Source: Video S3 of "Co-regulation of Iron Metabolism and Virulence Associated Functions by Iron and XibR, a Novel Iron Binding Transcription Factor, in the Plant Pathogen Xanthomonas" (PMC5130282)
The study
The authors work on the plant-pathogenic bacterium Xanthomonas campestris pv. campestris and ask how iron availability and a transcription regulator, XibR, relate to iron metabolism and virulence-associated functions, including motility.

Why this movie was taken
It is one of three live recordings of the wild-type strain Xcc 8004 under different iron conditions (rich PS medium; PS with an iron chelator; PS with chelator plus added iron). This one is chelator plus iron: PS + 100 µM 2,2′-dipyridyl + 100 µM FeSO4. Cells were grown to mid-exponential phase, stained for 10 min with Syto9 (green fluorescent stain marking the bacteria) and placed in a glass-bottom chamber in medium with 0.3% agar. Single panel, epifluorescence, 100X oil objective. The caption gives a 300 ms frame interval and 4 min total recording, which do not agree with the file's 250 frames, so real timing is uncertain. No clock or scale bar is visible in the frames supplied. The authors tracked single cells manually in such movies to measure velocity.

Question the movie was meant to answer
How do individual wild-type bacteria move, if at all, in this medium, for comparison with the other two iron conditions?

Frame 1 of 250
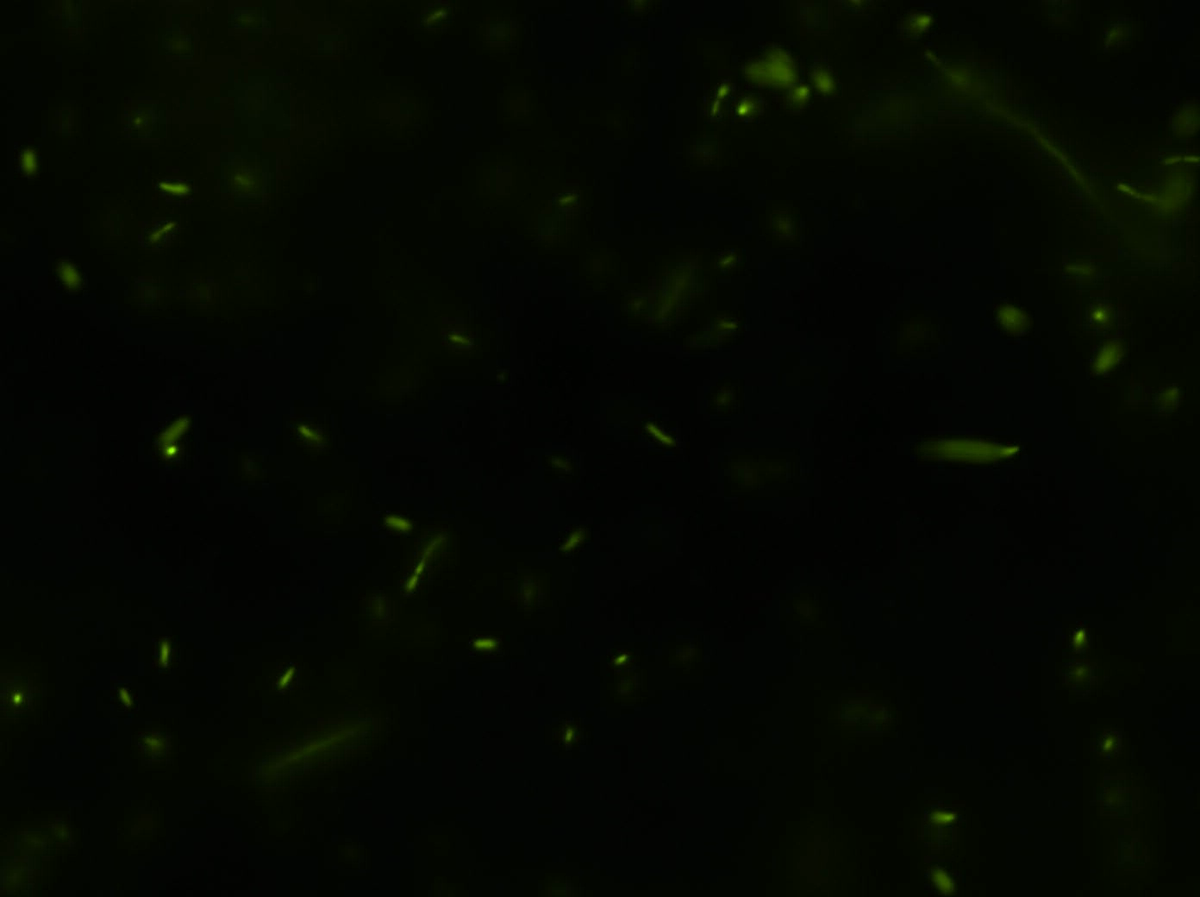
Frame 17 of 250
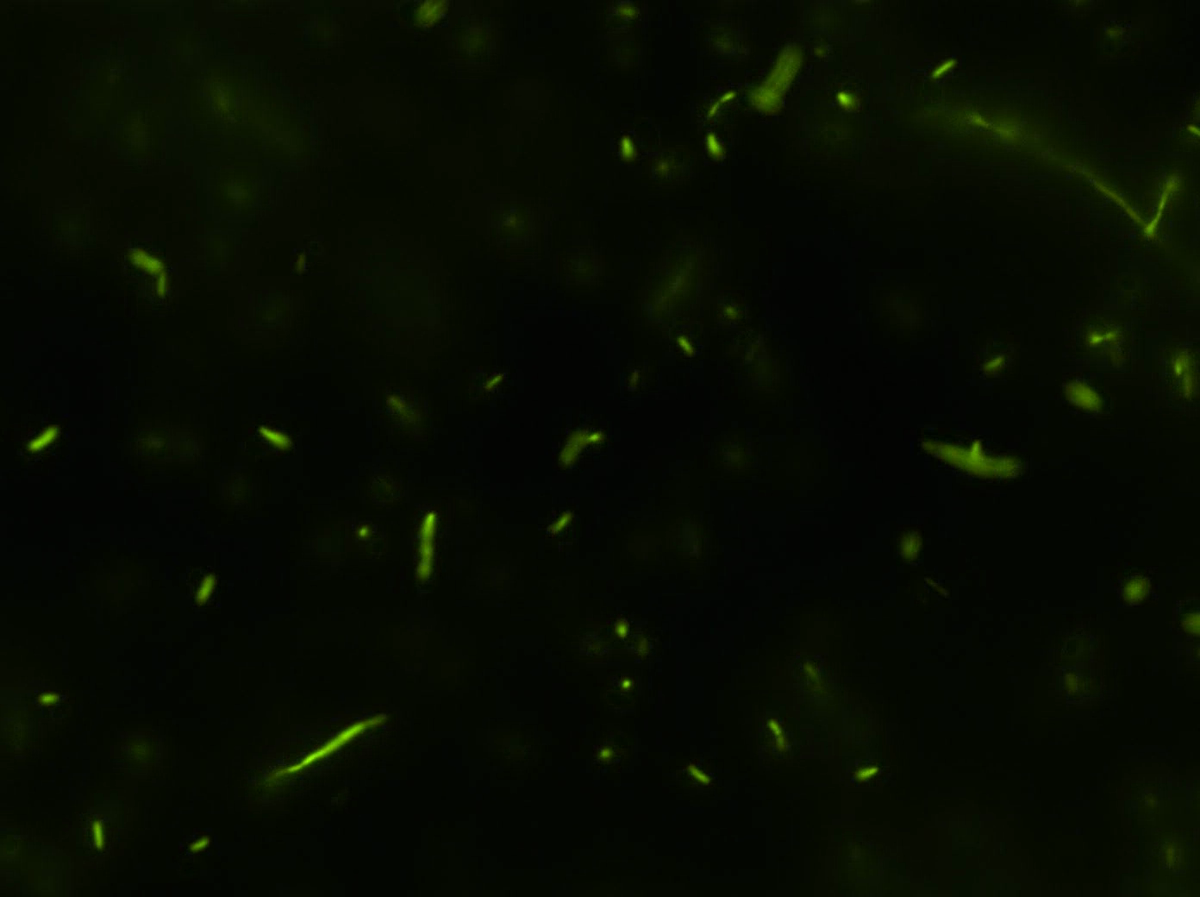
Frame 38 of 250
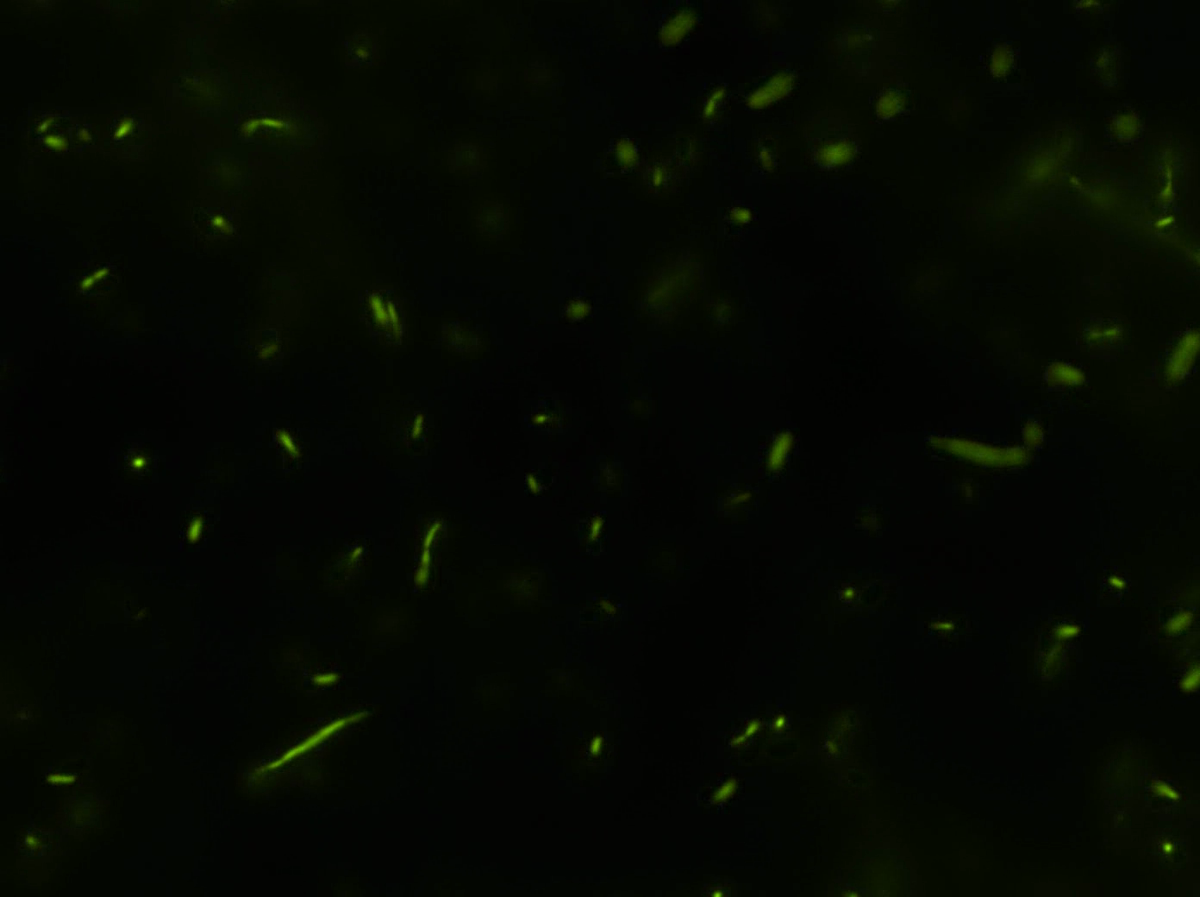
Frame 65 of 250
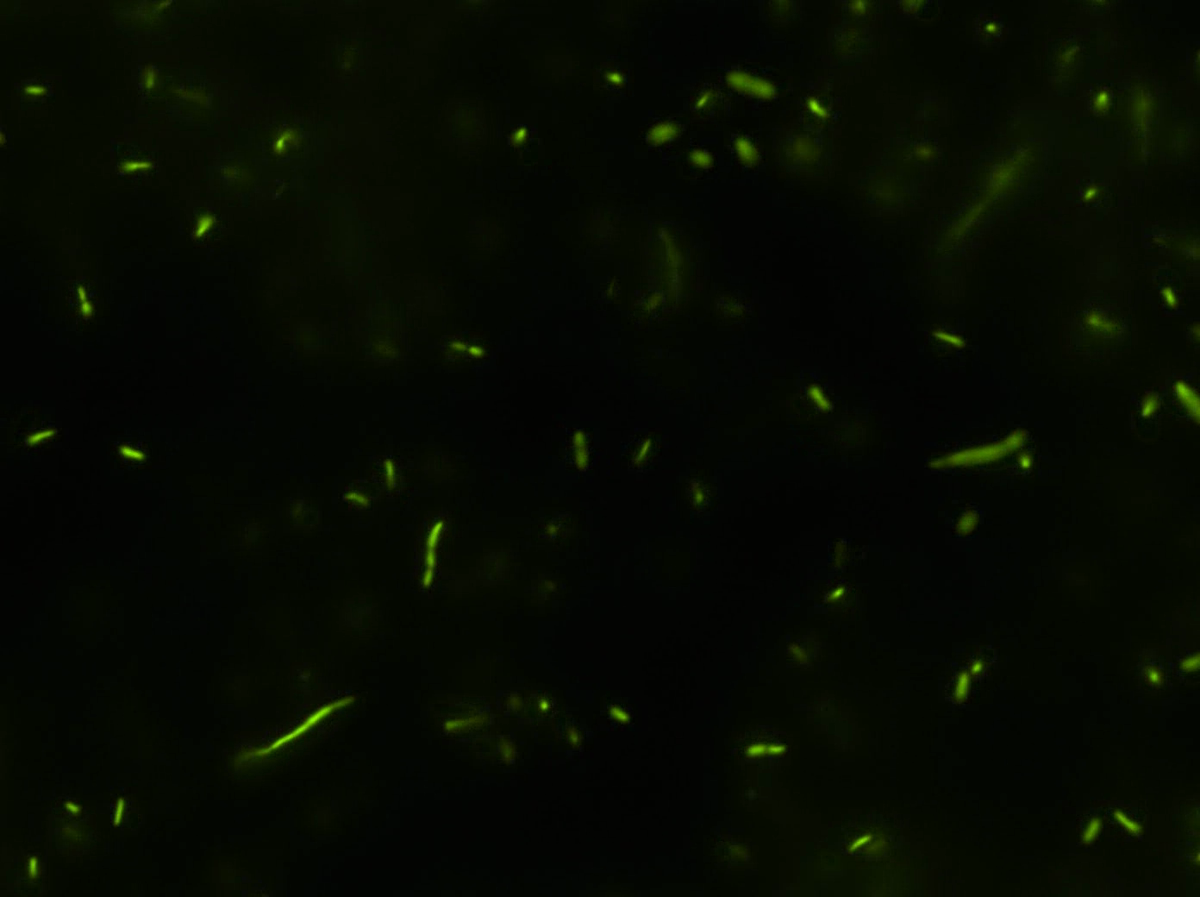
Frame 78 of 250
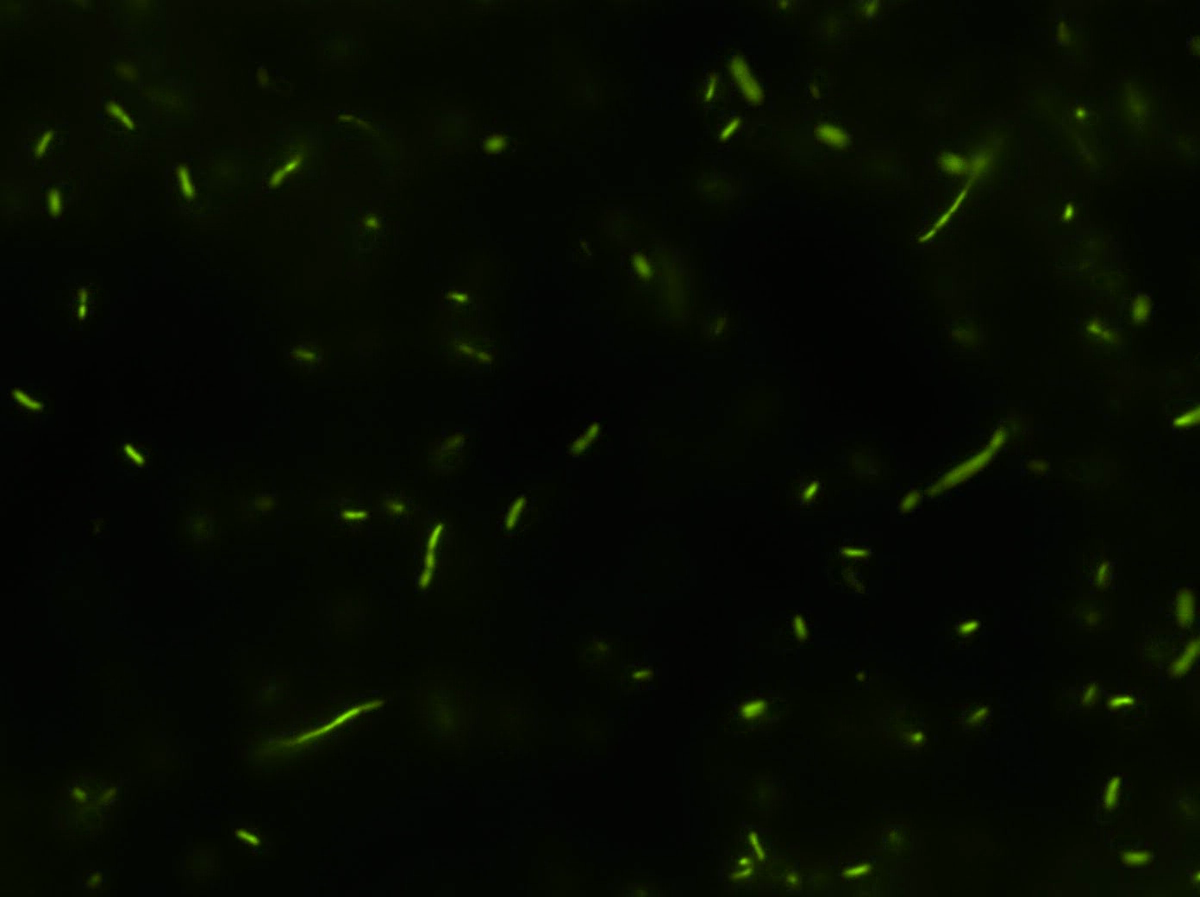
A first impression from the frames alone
Wild-type cells with iron restored show no recognisable swimming. Seen: short rods turn and take small undirected steps throughout, and no traced rod makes a sustained straight run. Earlier measurement in the notes: spread grows nearly in proportion to time over the first few frames, and few sharp rods lack a nearby cell in neighbouring frames. Known: this pathogen can swim with a polar flagellum, and 0.3% agar is normally permissive for swimming. Inference: cells may lack working flagella, have idle motors (low oxygen, stain, excitation light, handling or growth phase), or swim too weakly or rarely to see. A hand-tracked velocity from such cells would mostly report diffusion and the frame interval.

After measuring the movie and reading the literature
"Moving" bacteria appear to drift, not swim
In one movie of iron-restored bacteria, none of 412 tracked short cells showed steady forward swimming; they moved like passive rods jostled by water, so a speed tracked from such cells would mostly reflect diffusion and the frame interval.

First, what could not be tested: there is no killed, non-flagellated or known-swimming control movie. The case rests on statistics and synthetic swimmers.

The movie is meant to show wild-type Xanthomonas moving with iron restored. It shows many short rods that wander and turn. Of 412 tracked, 0 show significant persistence; 13 have p<0.05, where 20.6 are expected by chance. A single slow swimmer could be missed, but a population could not easily be: spread grows almost in proportion to time (exponent 0.92, interval 0.89-0.955), while simulated rods propelled at 3 px per frame give 1.09. No fast straight swimmer was found in any movie; the same search recovered 39 of 60 injected swimmers here, so a rare few percent remain possible.

Two measurements lean the other way. Steps are 1.23 times more variable along the cell than across it, at or just above what passive drag predicts, allowing weak propulsion. Short tracks, outside the main analysis, step farther, though also without persistence.

One test needs no clock or scale bar. Thermal translation and rotation of a rod are tied by its length. The ratio is about 0.23-0.28 here, depending on the length used, against 0.23-0.29 in theory. The rich-medium and low-iron movies also lack persistence (0 of 45 and 0 of 60 tracks), but give about 0.3 after length correction and 0.45-0.49 before it, from few cells. Unresolved back-and-forth swimming is less firmly excluded there.

The paper reads these recordings as movement, 21% greater under iron limitation, and plots about 0.8-1.1 um/s. In my tracks apparent speed falls from 9.4 to 3.2 px per frame as the lag goes from 1 to 7 frames, so no single velocity exists. With an assumed 0.0645 um pixel and 0.96 s interval, displacement alone gives 0.63-0.91 um/s; with the caption's 0.3 s it gives 2.0-2.9, which does not fit. I do not see the 21% rise between rich and low-iron medium (13.5 and 13.0 px/frame), in one field each.

Seen: tracked rods show no detectable swimming. Inferred: motion is thermal, and hand-tracked velocity would be mostly diffusion. Untested: why. Stain, light, handling, oxygen, growth phase and missing flagella all fit, and the strain spreads on swim plates. That diffusion contaminates bacterial tracks is known (PMC3909247); new here is only its measurement in these recordings.

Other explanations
1. Run-reverse swimming shorter than the interval, seen as extra diffusion. For: intervals of 0.3-1 s would hide it; S1/S2 MSD is about twice main; at 0.3 s their D exceeds thermal. Against: unit-free ratio is thermal in main and close to thermal in S1/S2 after length correction (few S2 profiles). Main 5%, S1/S2 20%.
2. Slow axial propulsion up to about 3 px/frame. For: axial excess 4.6 px2 (0.3-8.9). Against: exponent 0.92 vs 1.09 simulated; axial centroid noise or shape can give the excess. 7%.
3. Fast or rare swimmers missed by blur, focus or crowding. For: 21 of 60 injected swimmers missed in main; 43% of detections are outside analysed tracks. Against: 0 chains, 28 of 7443 bright orphans, no streaks in 8 viewed. As the main behaviour 3%; a few percent of cells not excluded.
Causes of non-swimming, all UNTESTED: (i) stain, light, handling or low oxygen before or at the start of filming; frames 1-25 already have diffusion-sized MSD; (ii) cells unflagellated or motors off at this growth phase, though the same strain spreads on swim plates. The movies cannot rank these.
Condition difference: main steps are smaller than S1/S2 (10.06+-0.12 vs about 13 px/frame). Drag, depth, cell size, density or frame interval could do this; Dr per frame is similar in all three (0.23, 0.27, 0.25), which speaks against a pure drag or interval change. One field each; unresolved.

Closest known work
Nearest opened: PMC3909247 (P. aeruginosa 3D tracking; passages opened) says bacterial motion contains a substantial diffusive contribution, smooths it out, and reports linearity of swimming patterns. Same: polar swimmer, warning about Brownian motion. Differs: cells really swim, other species, 3D.
PMC5378927 (passages opened): theory, swimming gives a ballistic MSD regime and passive rods a linear one. Same test, no Xanthomonas data.
PMC5130282 (source; opened): same movies treated as velocity.
PMC7029496 (passages opened): Xcc 8004 swims with one polar flagellum on 0.28% agar plates; population spread, no single-cell tracks.
PMC4038436 (search abstract only): Syto9-stained endophytes with Brownian-like movement. PMC9765564 (search abstract only): P. putida single-cell swimming.
Left as new: only the measurement that these three recordings lack detectable persistence and that diffusion can give speeds of the published size. No re-analysis of them was found in searches 18-20, 22-24, 28-30.

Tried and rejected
Common drift; swimming lost during filming: MSD only slightly lower later; tethered spinning: no turning-sign memory; fast swimmers: none, with injected controls, orphans inspected; selection of long tracks hiding swimmers: shorter tracks step farther but show no persistence. S2 frames 248-249: field changes abruptly (0 of 6 cells matched), a stage move, pause or splice. The axial/transverse values of the first simulation were wrong because I subtracted the mean of signed headings; replaced in a check. The judged length of 22 px was replaced by half-max lengths. Low matching in S1/S2 comes with few cells and flickering background, not evidence of speed.

